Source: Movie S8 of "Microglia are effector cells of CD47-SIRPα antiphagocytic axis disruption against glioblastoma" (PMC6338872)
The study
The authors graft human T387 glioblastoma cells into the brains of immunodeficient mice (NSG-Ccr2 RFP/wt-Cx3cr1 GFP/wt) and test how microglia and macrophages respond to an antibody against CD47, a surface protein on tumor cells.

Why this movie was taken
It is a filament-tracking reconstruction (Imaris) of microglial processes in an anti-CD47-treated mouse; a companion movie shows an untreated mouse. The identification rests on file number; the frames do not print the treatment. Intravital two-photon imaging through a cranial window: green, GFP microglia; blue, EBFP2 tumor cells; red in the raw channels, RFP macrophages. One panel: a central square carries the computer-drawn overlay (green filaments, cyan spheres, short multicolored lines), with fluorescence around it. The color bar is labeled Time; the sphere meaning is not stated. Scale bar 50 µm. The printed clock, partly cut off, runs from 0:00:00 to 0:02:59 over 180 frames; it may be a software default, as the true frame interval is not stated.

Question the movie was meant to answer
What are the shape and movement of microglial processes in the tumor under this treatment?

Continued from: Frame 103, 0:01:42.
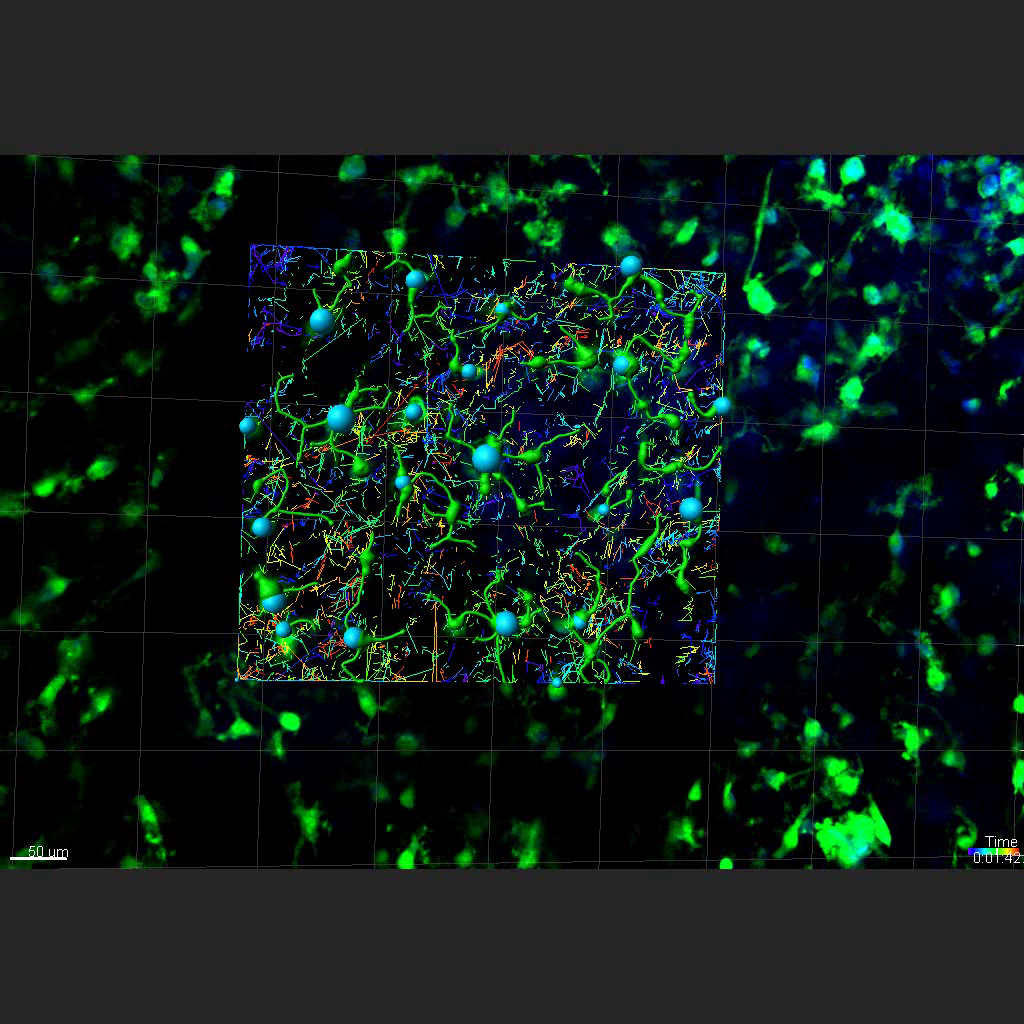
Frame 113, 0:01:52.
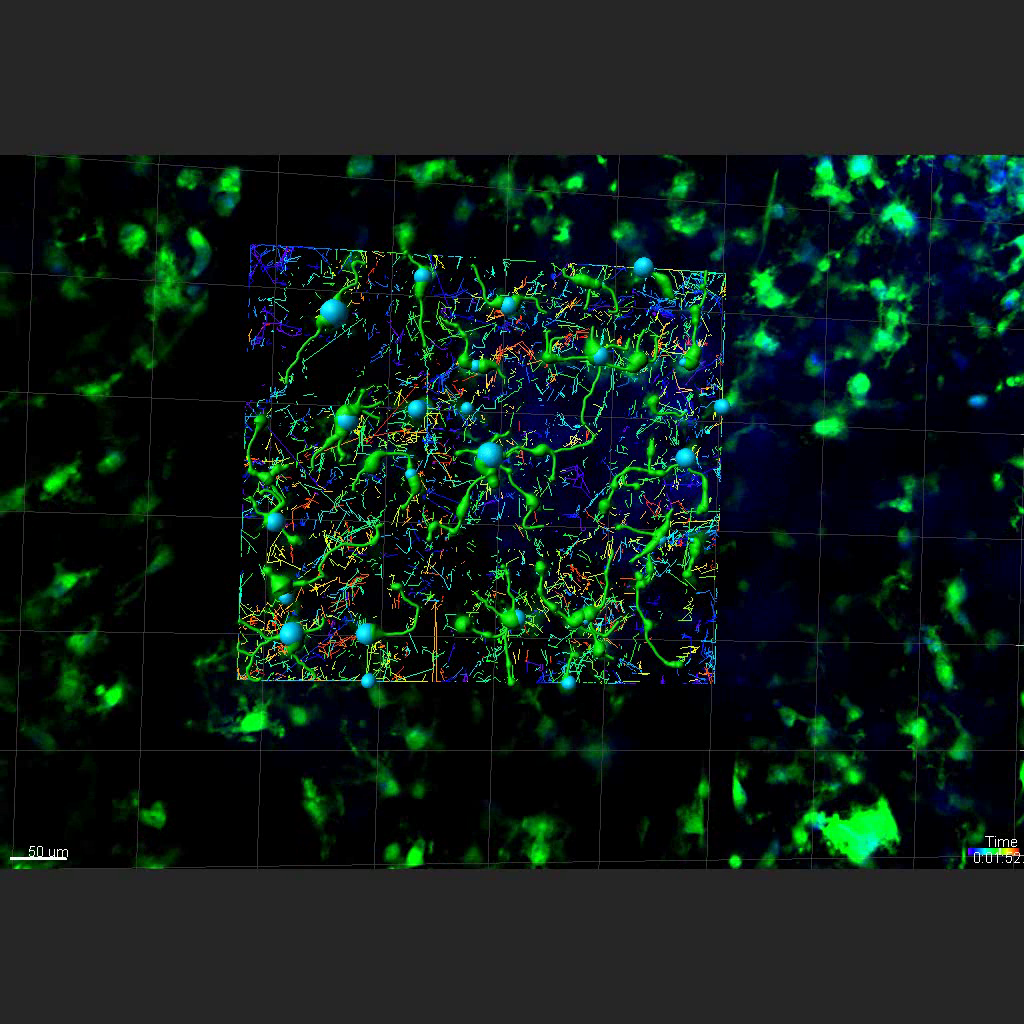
Microglia still hold their places beside the tumor, and the main change looks like a continued, gradual change in imaging depth rather than a response to it. The teardrop cell stays smooth and keeps its long process through half of the interval. Its body then becomes bumpy and finally ragged, with short points, while the process fades along its length and seems to separate from the body. Retraction should shorten a process progressively from the tip, so the process more likely left the focal plane, and its attachment to this body is uncertain.

Nearby, the loose GFP chain becomes a beaded, spiky group around a dark space, and one neighbor looks rounder. A third cluster, very bright and well over 100 µm from where the first stood, toward the tumor-poor side, fills in to a solid mass after entering from the edge of the field. Across the tumor-poor side a curved body with faint EBFP2-like signal in its hollow sharpens and a bright compact cell is lost. That hollow could hold tumor material, but no engulfment is seen. Bodies share a shift of roughly 8 to 10 µm, so there is no resolved migration.

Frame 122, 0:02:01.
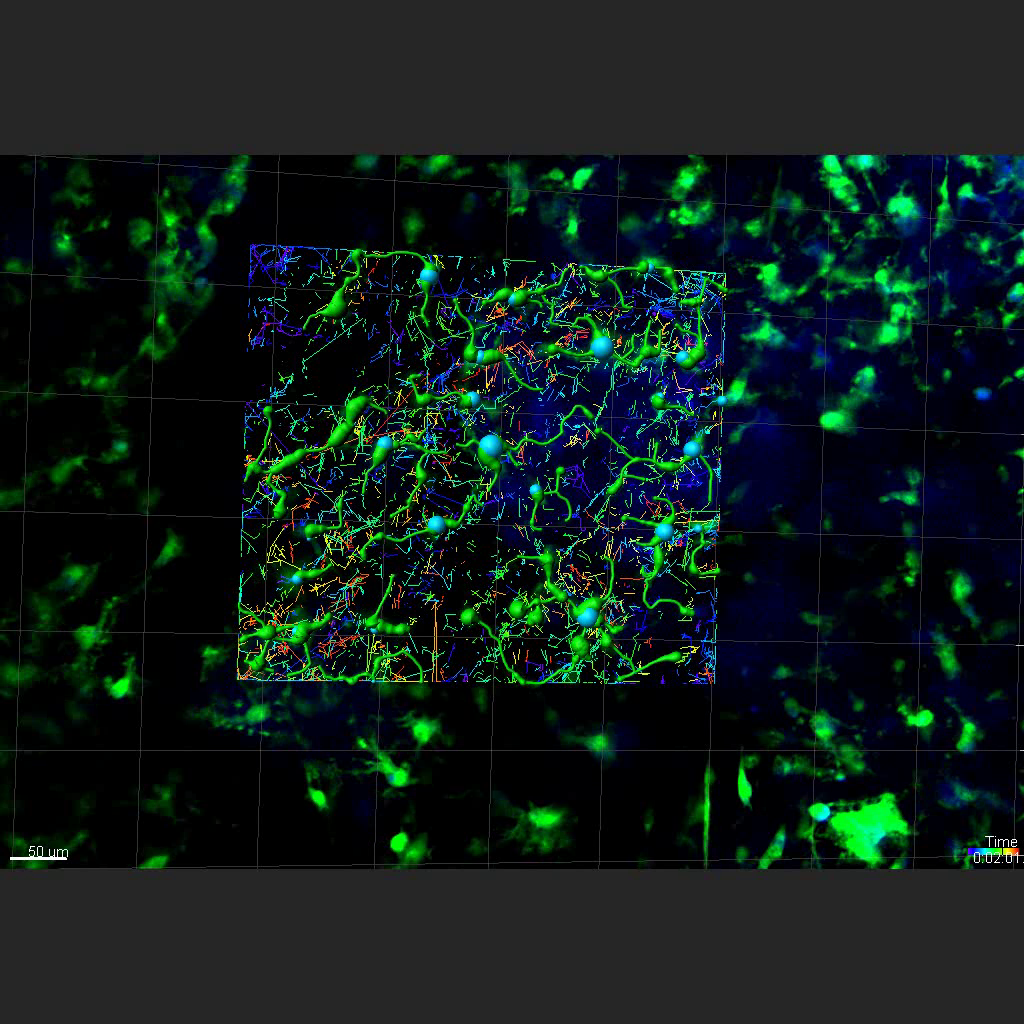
Microglia between the traced region and the edge of the field show clearer arbors while their bodies keep their spacing, probably because more of each cell has come into focus. One compact cell becomes spiky, a blurred one resolves into a flattened star, and a fan of processes already present sharpens on its neighbor. Actin-driven sprouting could do this, but one nearby body tightens and another dims into fine, beaded strands, so the changes have no common direction.

Near the third cluster, a straight GFP process of about 80 µm appears along most of its length without an advancing tip. Its straightness might reflect growth along a vessel, but no vessel is labeled. The other long process, earlier assigned to the teardrop, is now lost.

A round body with both GFP and EBFP2 signal becomes distinct at that cluster's edge, with EBFP2 filling one side of it; contact, uptake or depth overlap all remain possible. The hollow I thought might hold tumor material is no longer resolved, weakening that candidate. Bodies share a shift of roughly 8 µm, with no resolved migration.

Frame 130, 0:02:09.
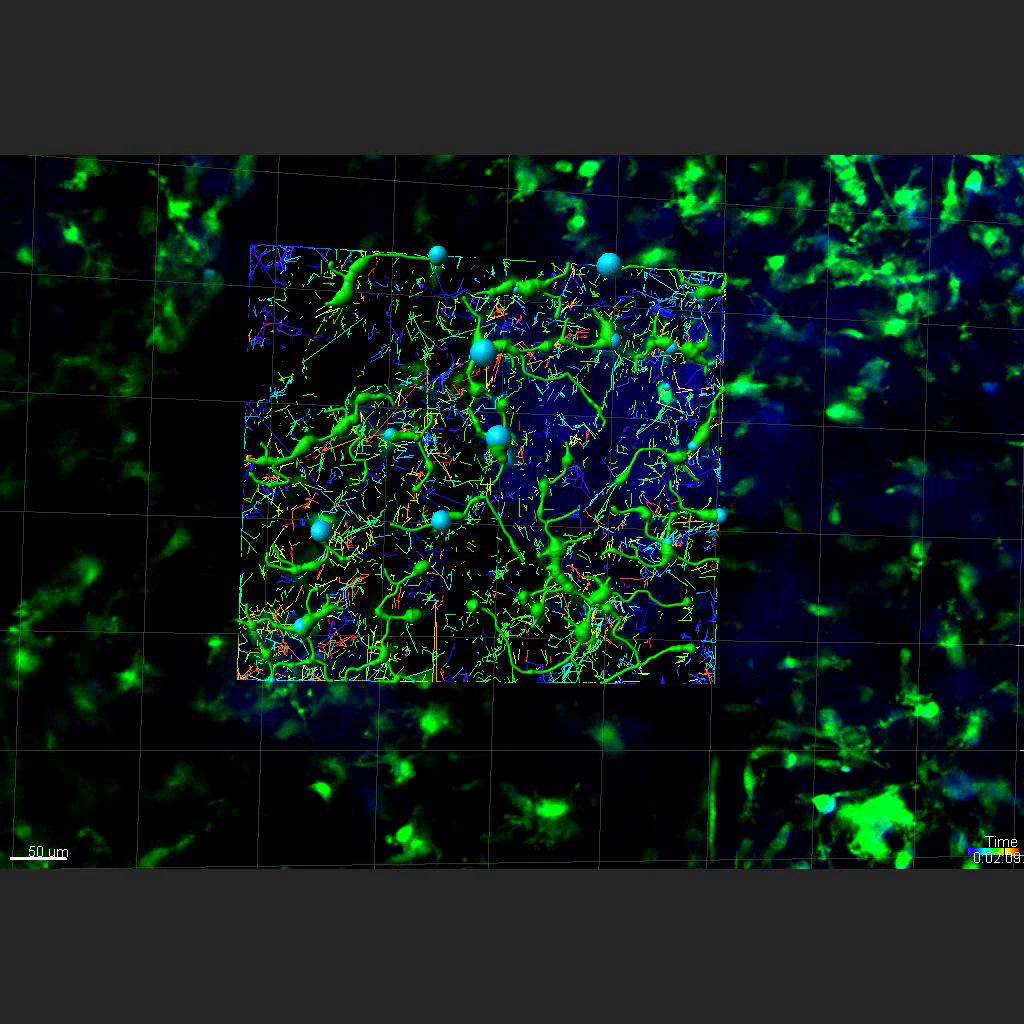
A round body carrying GFP and EBFP2 stays at the edge of the third cluster without visible engulfment. It keeps its place through a shared tissue shift of roughly 10 µm, but cells stacked in depth would move with the tissue too. Contact between a microglial cell and tumor material, earlier uptake and chance overlap therefore all remain open. EBFP2 fills one side of the body and GFP the other, and the body neither sinks into the cluster nor loses most of its EBFP2.

Beside the cluster, the slim teardrop narrows and dims while hooked, looping GFP strands appear beside it around a dark space. Actin-driven extension could form them, but the space holds no clear EBFP2. At the edge of the traced region, a compact cell gains points over successive frames, and fine processes sharpen among tumor cells late in the interval.

Below the tracing, the flattened star and the fan lose fine processes while their bodies remain, so their recent clearer arbors were probably a passing focus effect. The long straight process persists, dimmer.

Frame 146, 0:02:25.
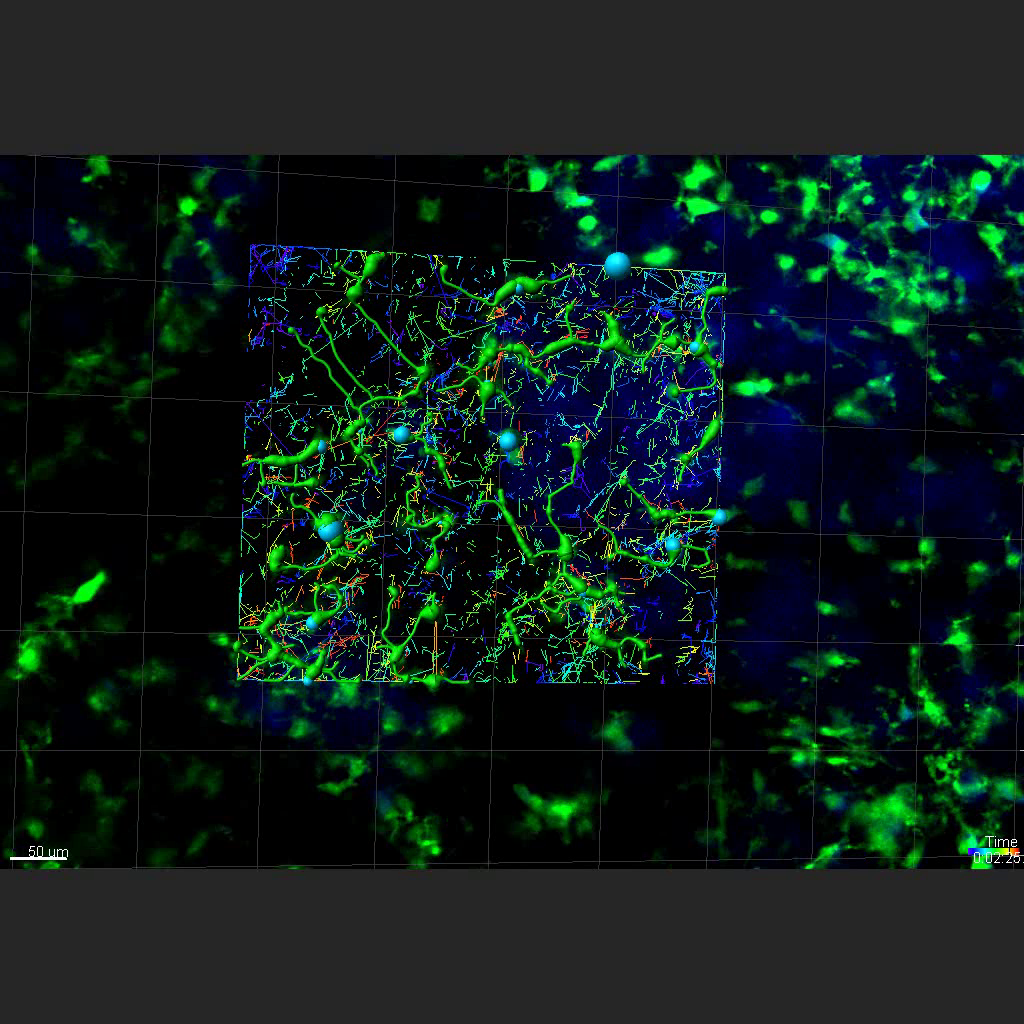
Microglia beside the tumor probably have not dispersed; the imaged plane seems to be leaving the third cluster. The cluster stays bright and dense at first, then dims fairly quickly into a speckled patch, moving only with the tissue. The round GFP- and EBFP2-positive body at its edge dims at about the same time, until only a faint EBFP2 trace is left. Engulfment and digestion could remove EBFP2 signal, but nothing is seen closing around the body, and its GFP goes too. A section passing out of the body explains both labels fading together.

The long straight process also fades along its length, and the looping strands give way to a streaky, radiating patch. Above the cluster, a compact cell thins into a knobbly, branched chain, possibly through actin-driven remodeling or as a new optical section. A distant tumor-poor microglial cell meanwhile brightens into a spindle, which argues against bleaching alone.

Compact microglia in the tumor-rich tissue keep their spacing through a shared shift of several micrometers, so there is no resolved migration.

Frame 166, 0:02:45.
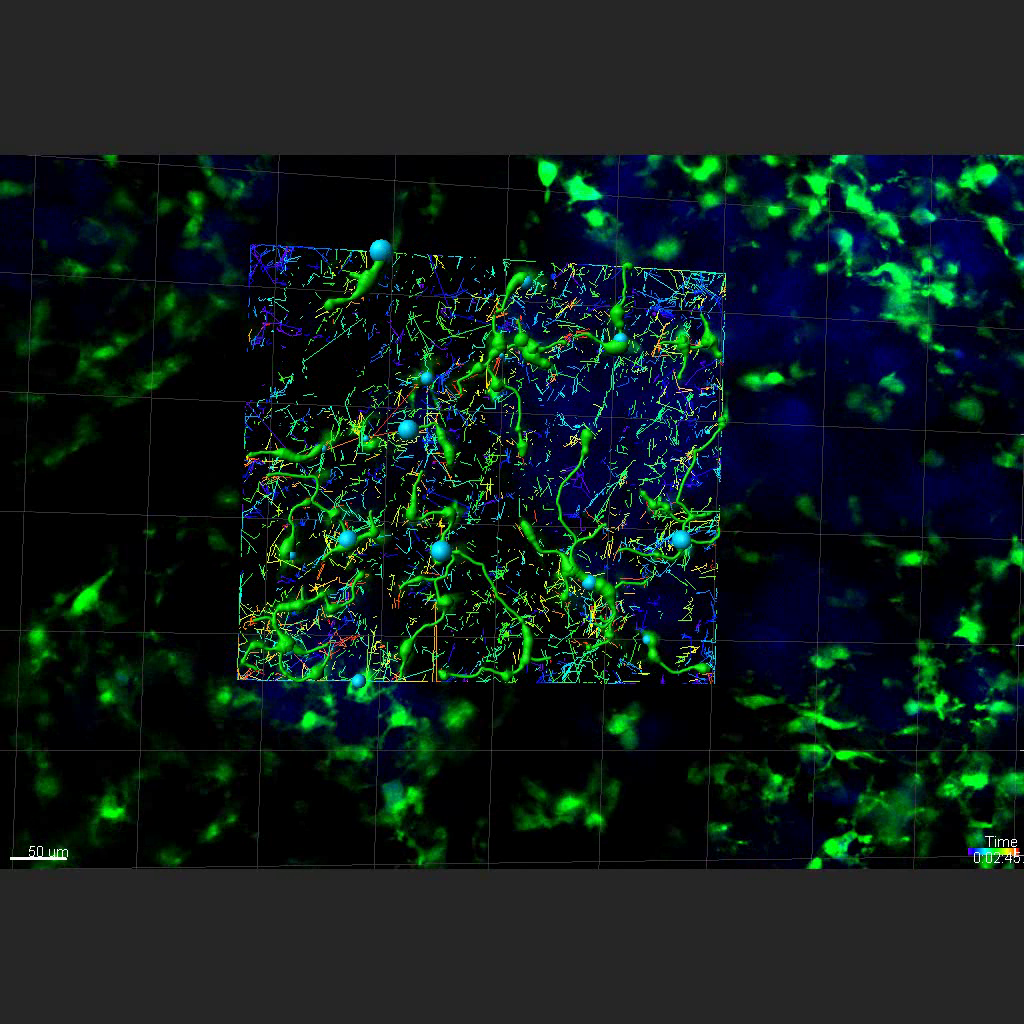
Microglia just below the traced region probably border small groups of tumor cells, and more of that contact zone is coming into view. Blurred GFP bodies there sharpen over successive frames into compact cells with short arms, partly framing dark, EBFP2-positive patches. Actin-driven arms could be spreading over tumor surfaces, but bodies, arms and EBFP2 sharpen together, so a slow change in depth is likelier. The patches stay open, and none is seen entering a microglial cell. Farther down, an EBFP2 spot remains against a brightening GFP cell, possibly contact but not shown uptake.

Among the tumor cells on the opposite side, compact profiles resolve into a broad, branched microglial cell with a thin arm, while the streaky patch below separates into wavy, tapered cells. These forms again suggest that nearby microglia are not uniformly amoeboid. The tumor-poor spindle persists but dims. Most bodies beside the tumor share a shift of about 8 µm, with no resolved migration.

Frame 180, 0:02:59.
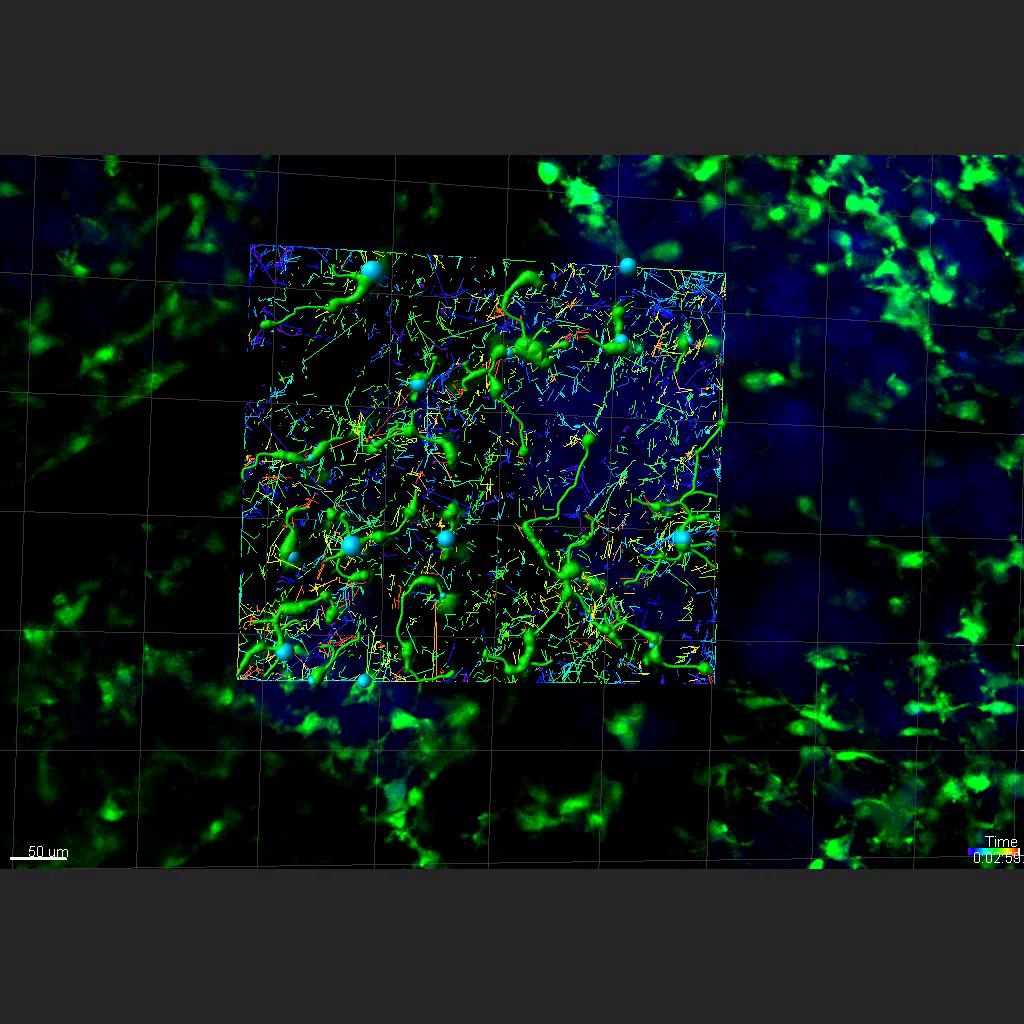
Microglia below the traced region keep their places around the tumor-cell patches as the recording ends. The compact cells and short arms there sharpen further, but the EBFP2-positive patches stay open between them. The EBFP2 spot also remains against its GFP neighbor, whose lower part resolves into a knobbly, branched chain. This supports persistent proximity, perhaps contact, but shows no uptake.

The clearest change is on the tumor-poor side. The spindle first lengthens and pales, then breaks into a dim, ragged, forked profile displaced about 10–15 µm, while nearby bodies barely move. Actin remodeling could do this, but a tilted cell would also seem to slide and fragment as the imaged plane moves through it, so depth change remains likelier.

Overall, these microglia range from compact to branched, with no resolved collective migration or completed engulfment. Depth changes and tissue motion leave process motility uncertain, and this movie alone cannot establish an anti-CD47 effect.

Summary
Microglia survey tissue with actin-driven processes. Tumor CD47 normally restrains their engulfment through SIRPα, and anti-CD47 should release that brake. At 0:00:00, Cx3cr1-GFP cells crowd the tumor-poor side and look sparse and dim among EBFP2 tumor cells. At 0:00:36 many profiles across the field are replaced in one step, while the large cluster beside the tumor persists. By 0:00:50 an arm seems to reach an EBFP2 spot, and at 0:00:59 a hood seems to form over tumor material already touching the cell; neither develops further. After the shift at 0:01:09, many rounded GFP bodies are visible within tumor-rich tissue. Three different clusters then take turns: the first fades from about 0:01:14 to 0:01:32, a second among the tumor cells breaks up by 0:01:42, and a third, which enters from the field edge, fills in by 0:01:52 and fades by 0:02:25. Compact and branched cells border diffuse EBFP2 at 0:02:59. After correcting for tissue shift, the view grows steadily less like any earlier one, is almost unrelated after about 50 frames, and never returns. Local process motility would leave bodies recognizable, so the imaged plane probably moves steadily through depth; the sequence could even step through depth rather than time. No completed engulfment or collective migration is resolved.

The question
The movie answers partly for shape and poorly for movement. GFP cells range from rounded and compact (0:01:14) to bushy, spiky or elongated (0:00:36, 0:01:27, 0:01:32 and 0:02:59), and tracing shows mostly a few bent processes per cell, probably missing fine branches. Real extension and retraction cannot be separated from tissue shifts (about 10 µm in one step at 0:00:16 and 0:01:09), depth change and retracing. Traced links overlap by less than half from one frame to the next and switch without matching growth, and the time-coded lines stay nearly fixed, so they give no process speed I can trust. In other mouse cortex, processes move toward damage at about 1.6–2.6 µm per minute [PMC6513965], but without a frame interval nothing here can be compared with that. The untreated companion also changes view progressively and is shown at a wider scale with a different tracing layout. The two movies therefore cannot establish an anti-CD47 effect. No RFP macrophages are resolved outside the tracing.

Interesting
1. Compact and branched GFP cells sit near each other beside the tumor (0:00:36, 0:01:37, 0:02:59). This could reflect different activation states, or macrophages: after stroke, recruited Ccr2-high monocytes convert to Cx3cr1-high macrophages in the brain [PMC8421302]. I am fairly sure of the mixed shapes, unsure of the cause. Test: three-dimensional morphology with RFP, P2RY12 and TMEM119, treated versus untreated.

2. Rounded bodies among tumor cells carry both GFP and EBFP2 signal (0:01:14), and one sits at the third cluster's edge (0:02:01 to 0:02:09). In that one, EBFP2 fills one side and GFP the other, and the signals rise and later fade together, as when a section passes through a body. They could be microglia containing tumor material, close contacts, depth overlap or spectral bleed-through. Confidence in uptake is low. Test: single-color controls, fine depth stacks, CD68 staining and a pH-sensitive tumor label.

3. Long, straight GFP processes of about 70–90 µm appear at 0:01:32 to 0:01:42 and 0:02:01 to 0:02:09. They might follow vessels or fiber tracts. I am moderately sure they are real structures, but their parent cells are uncertain and the guidance idea is a guess. Test: dextran-labeled vessels, myelin imaging and sparse microglial labeling.

